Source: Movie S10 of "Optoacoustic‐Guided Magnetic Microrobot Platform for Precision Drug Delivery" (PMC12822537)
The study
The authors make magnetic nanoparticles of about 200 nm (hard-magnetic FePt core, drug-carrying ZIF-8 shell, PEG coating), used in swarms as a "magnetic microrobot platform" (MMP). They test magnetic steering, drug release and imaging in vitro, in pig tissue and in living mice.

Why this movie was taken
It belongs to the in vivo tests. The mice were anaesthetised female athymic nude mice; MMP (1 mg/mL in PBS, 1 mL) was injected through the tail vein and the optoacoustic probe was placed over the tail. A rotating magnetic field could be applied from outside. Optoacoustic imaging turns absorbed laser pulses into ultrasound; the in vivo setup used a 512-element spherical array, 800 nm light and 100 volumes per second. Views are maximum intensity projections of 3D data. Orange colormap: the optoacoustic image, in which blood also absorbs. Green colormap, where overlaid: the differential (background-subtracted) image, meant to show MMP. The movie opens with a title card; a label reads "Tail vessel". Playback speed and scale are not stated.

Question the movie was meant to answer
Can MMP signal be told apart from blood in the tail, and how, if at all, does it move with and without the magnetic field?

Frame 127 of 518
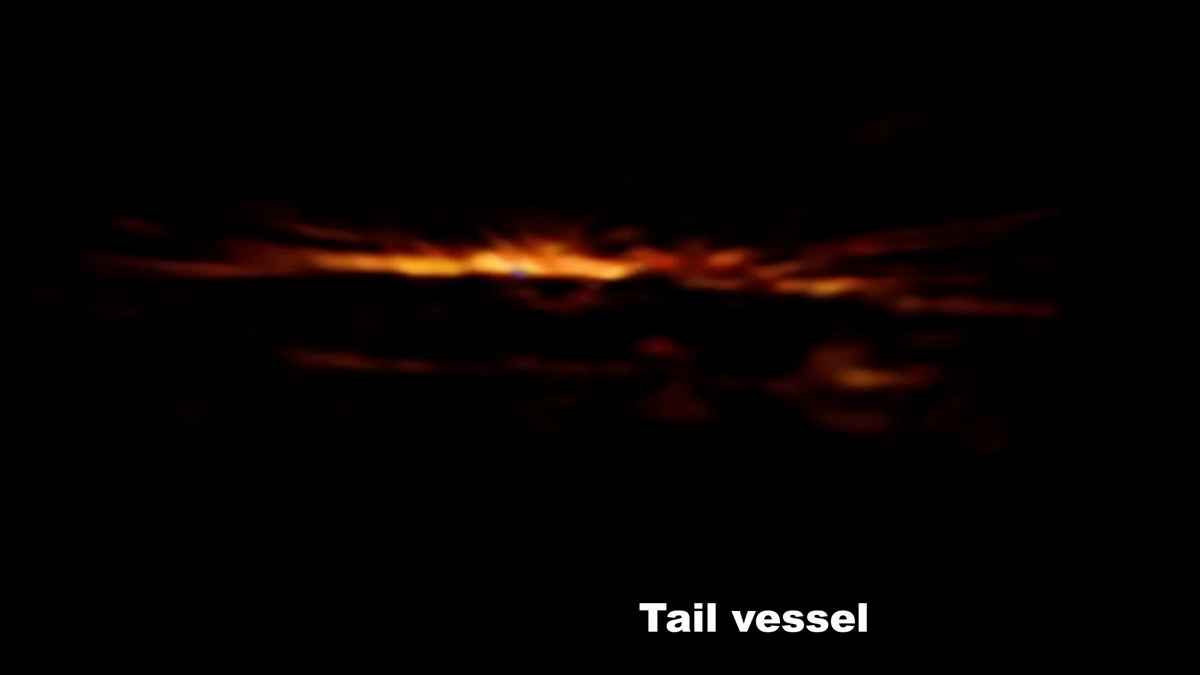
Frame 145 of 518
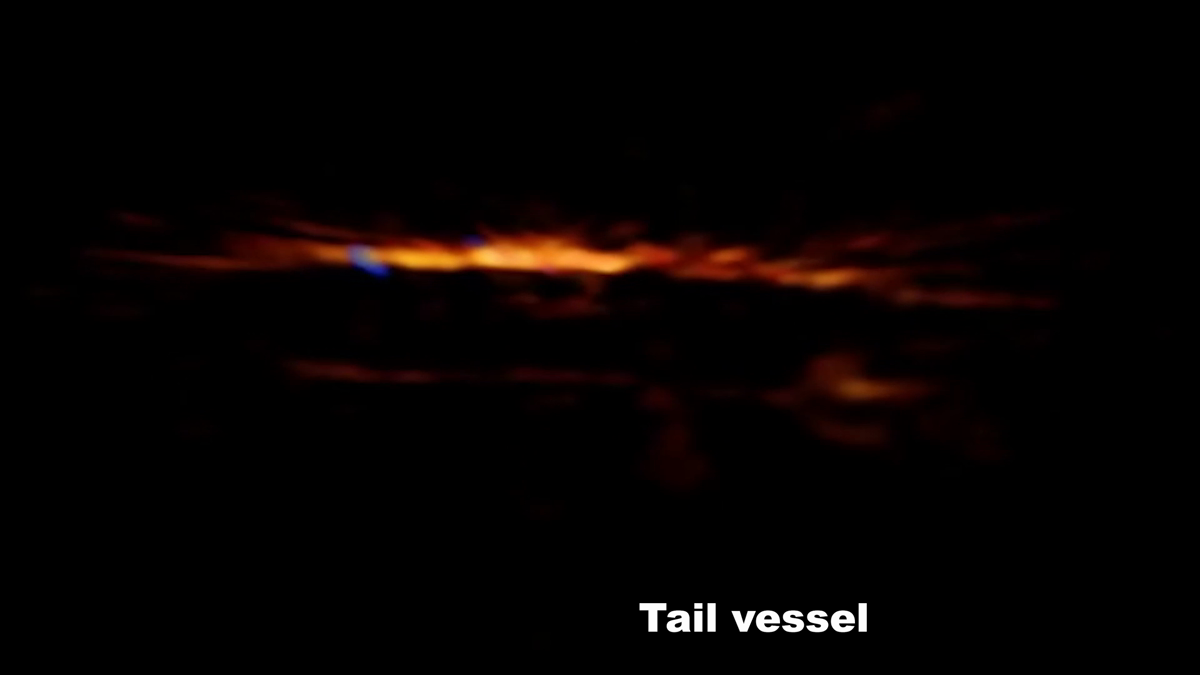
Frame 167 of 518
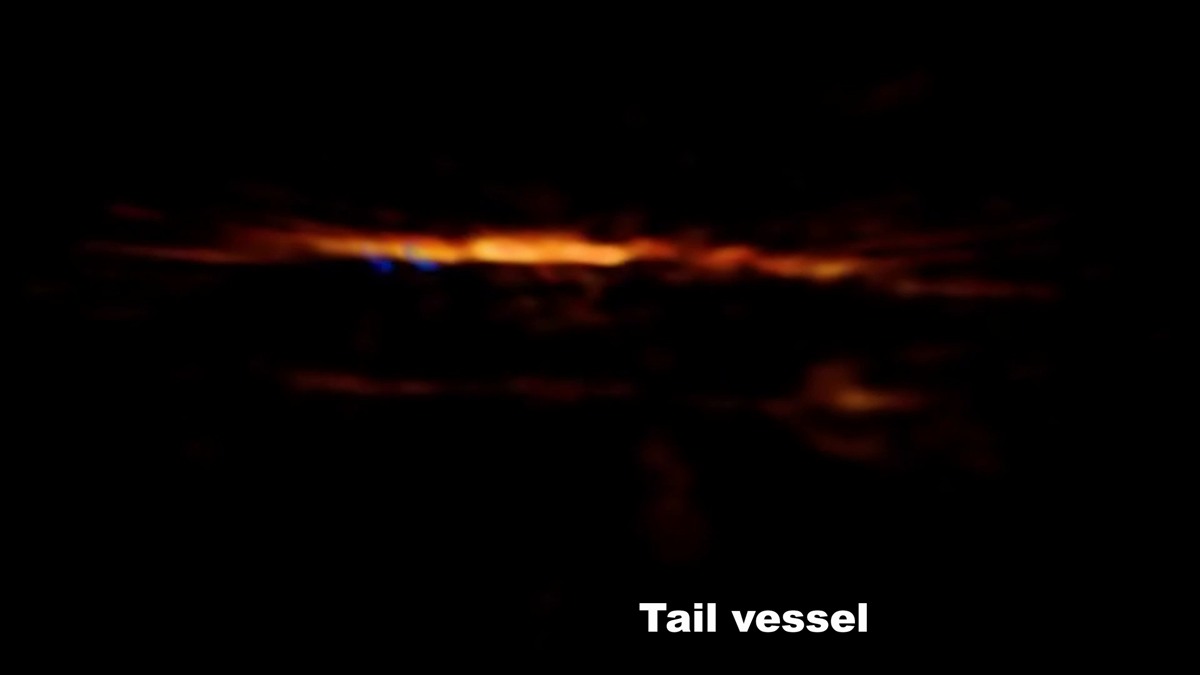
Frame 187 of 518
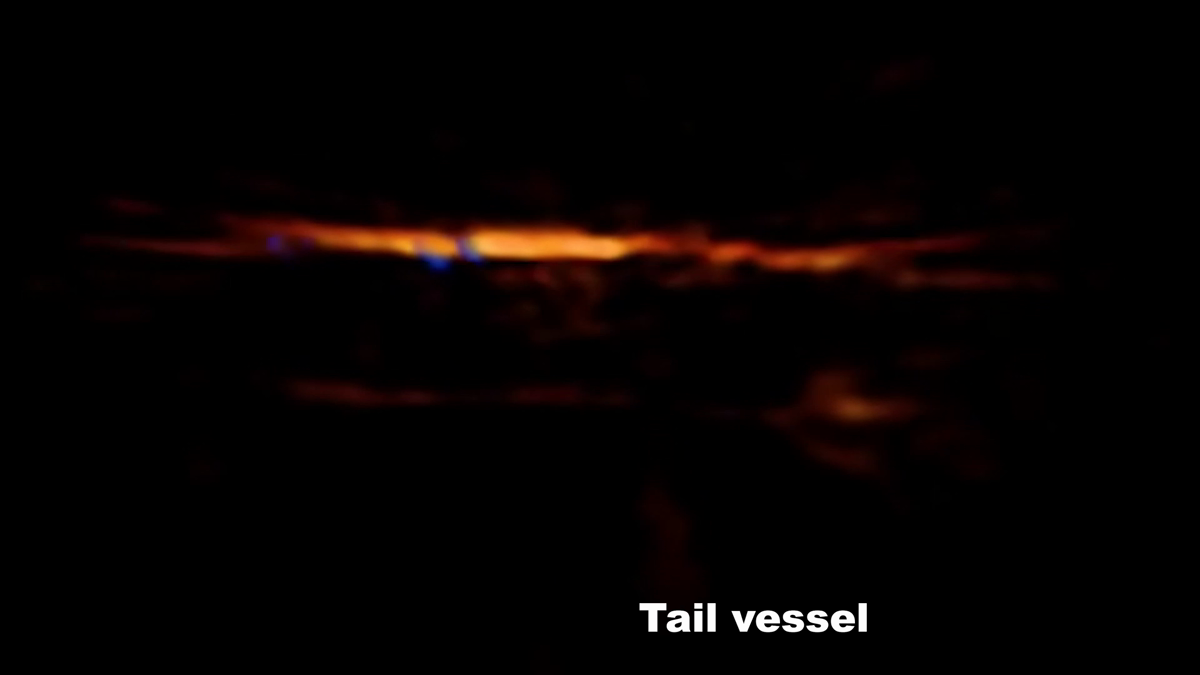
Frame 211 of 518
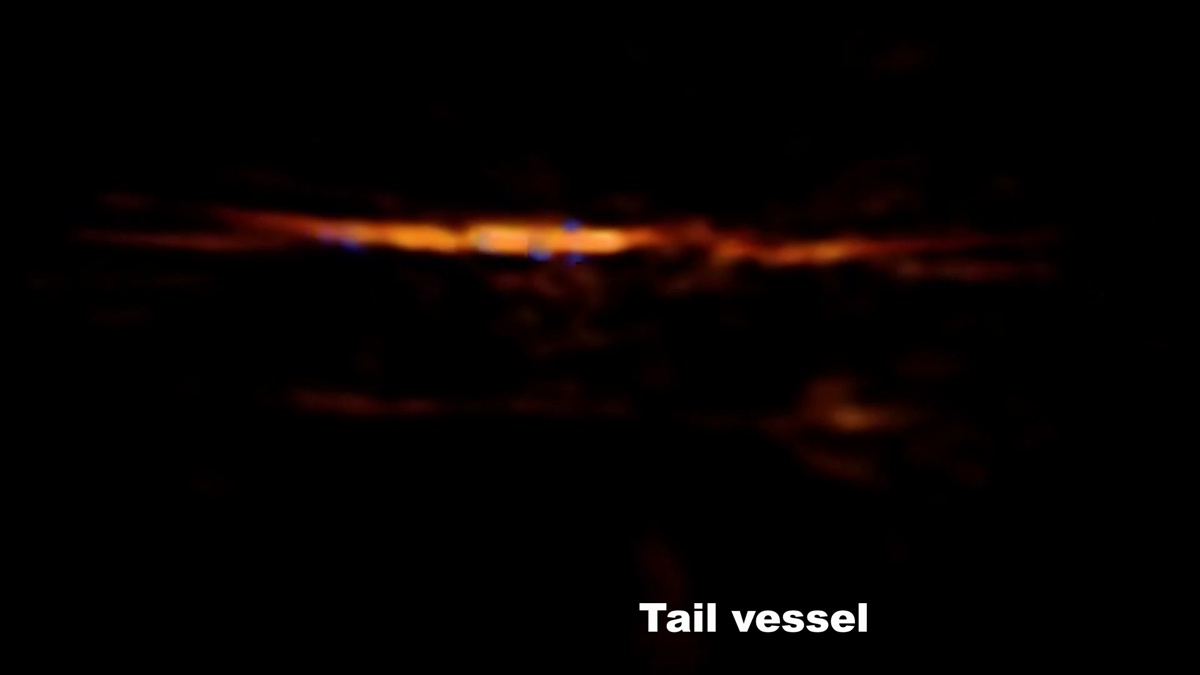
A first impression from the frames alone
Travel is about equally fast in both directions. Seen: measured roughly on the contact sheets, the strong outward cluster (236 to 301) and the leading return cluster (340 to 405) cover similar distances in the same number of frames, within about 10 to 20%. The weak early pair (163 to 192) moves at a similar rate. Established: if blood carries clusters one way and a field drives them back against that flow, the return speed is drive minus flow, so equal speeds need a drive of about twice the flow. Inference: the near-symmetry fits better with almost still blood and a reversed field, with blood flow that itself reversed, or with two vessels of similar flow. It is not the natural signature of rolling against steady flow. The two legs may have different playback rates, which would make the match meaningless.

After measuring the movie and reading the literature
Particle clusters travel about equally fast both ways
In one movie of a mouse tail vessel, particle clusters moved at roughly the same speed in both directions, but only two of four track pairs matched within 20 percent and, with no time stamps or flow reading, the match cannot show what drives them.

The decisive tests for the cause are missing: no time stamps, flow reading, non-magnetic tracer or field-off tail control was found in the paper or movie. What follows rests on one movie and one visible vessel.

Moving particle signal is laid over a static, slowly turning picture of the tail vessel. There are 131 distinct images, each held about three playback frames in both legs. A kymograph shows rightward tracks, a gap of about ten images, then leftward tracks. The strong outward cluster moves 7.8 px per image and the return leader 8.2, as the first reader estimated. But on a shared stretch that same pair differs by 25%, and only two of four long outward-return pairs lie within 20% (ratios 1.01, 0.89, 1.25, 0.71). Return clusters range from 4.2 to 8.6. The speeds are comparable, not closely matched.

The reader's arithmetic assumed blood carries one leg and the field drives the other. Figure 6B labels the legs as magnetic rotation in one and then the opposite direction, with blood flow drawn the same way. If both legs are driven and speeds simply add, a match would mean little flow. Wall rolling weakens even that: the paper's tube data keep about 0.6 mm/s against 10 mm/s, and another swarm differed by only about 40 um/s between directions in blood at 150 um/s. Near-symmetry therefore does not separate still blood, rolling in moving blood, or reversed flow.

Absolute speed could. From Figure 6B's bars one image step is about 60 um (inference). At consecutive 100 Hz volumes that is about 6 mm/s, tenfold above the best rolling speed (about 0.63 mm/s), and flow must carry both legs. At real-time playback it is about 0.6 mm/s, and rolling fits. The other movies did not settle the timing.

The turn-round is ambiguous. Overlay vanishes and returns within one or two images, which suggests a join or filter block. Yet the last outward steps shrink, and the return starts at nearly the same place (x 571 and 572) with growing steps, as a filmed reversal would. I withdraw a firm claim of two joined clips. A mirrored copy lacks support; two neighbouring vessels cannot be excluded because the tracks lie within one blob width.

The paper shows both directions; a comparison of their speeds was not found in the parts read. Similar two-way motion is known in vitro, so the addition is small: a rough speed comparison in one living vessel, cause untested. Time stamps for each clip plus a flow tracer would decide it.

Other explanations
1. Reversed-rotation rolling near a wall (35%). For: Fig 6B labels the legs 'Magnetic Rotation one direction' and 'opposite direction' under one blood-flow arrow; rollers can show little up/down difference (PMC10042322: about 40 um/s in blood at 150 um/s). So near-equal speeds do not require still blood. Against: needs playback near real time; two-fold spread within the return leg.
2. Field drives only the return leg with drive = 2x flow (under 5%, included in 1): contradicted by the Fig 6B labels.
3. Two adjacent vessels with opposite flow (15%). For: offsets from the bright ridge differ (A1 +12 px; A2 from +11 to -2; return tracks -5 to -8). Against: extrapolated separation about 10 px (roughly 75 um), below the 30 px blob size. Unresolved, not excluded.
4. Leg 2 is leg 1 played backwards (about 3%). Reversed leg 2 against leg 1 correlates 0.44, which is more than leg 2 forward (0.25) as expected from slope sign, but less than leg 1 with itself at shifted lags (0.53); track number and spacing differ. No support; a reversed clip from another moment cannot be excluded.
5. Different volume skipping in the two legs (about 7%). Display cadence is equal, sampling is unknown.

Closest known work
PMC10042322 (opened, passages) is nearest: a nanoparticle swarm driven both down- and upstream in blood at 150 um/s in a chip, differing by about 40 um/s. Same: both directions, modest difference. Differs: in vitro, known flow, slower. PMC13054206 (opened, passages): liquid-metal rollers go upstream near walls, those mid-channel are swept down. PMC12822537 (source, opened): same clips, no speed comparison found. PMC8020797 and PMC9586970: search abstracts only. What is left as new: only the in vivo speed comparison in one mouse tail movie, with cause untested. Three searches on tail-vein flow or reversal gave nothing usable.

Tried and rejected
Mirror-copy test (no support). Two-vessel test from the turning view: undecided. Turn-round test: my first reading, that A2 does not slow, is withdrawn; its last tracked steps shrink, though the tracker is noisy there. Calibrating the volume step from S11: broad step distribution, inconclusive. The 1 cm bar in Fig 6D looks too small for a mouse brain (inference), so Fig 6E speeds were not used, and it is a caution on the Fig 6B bars too. Two scripts failed and were redone.

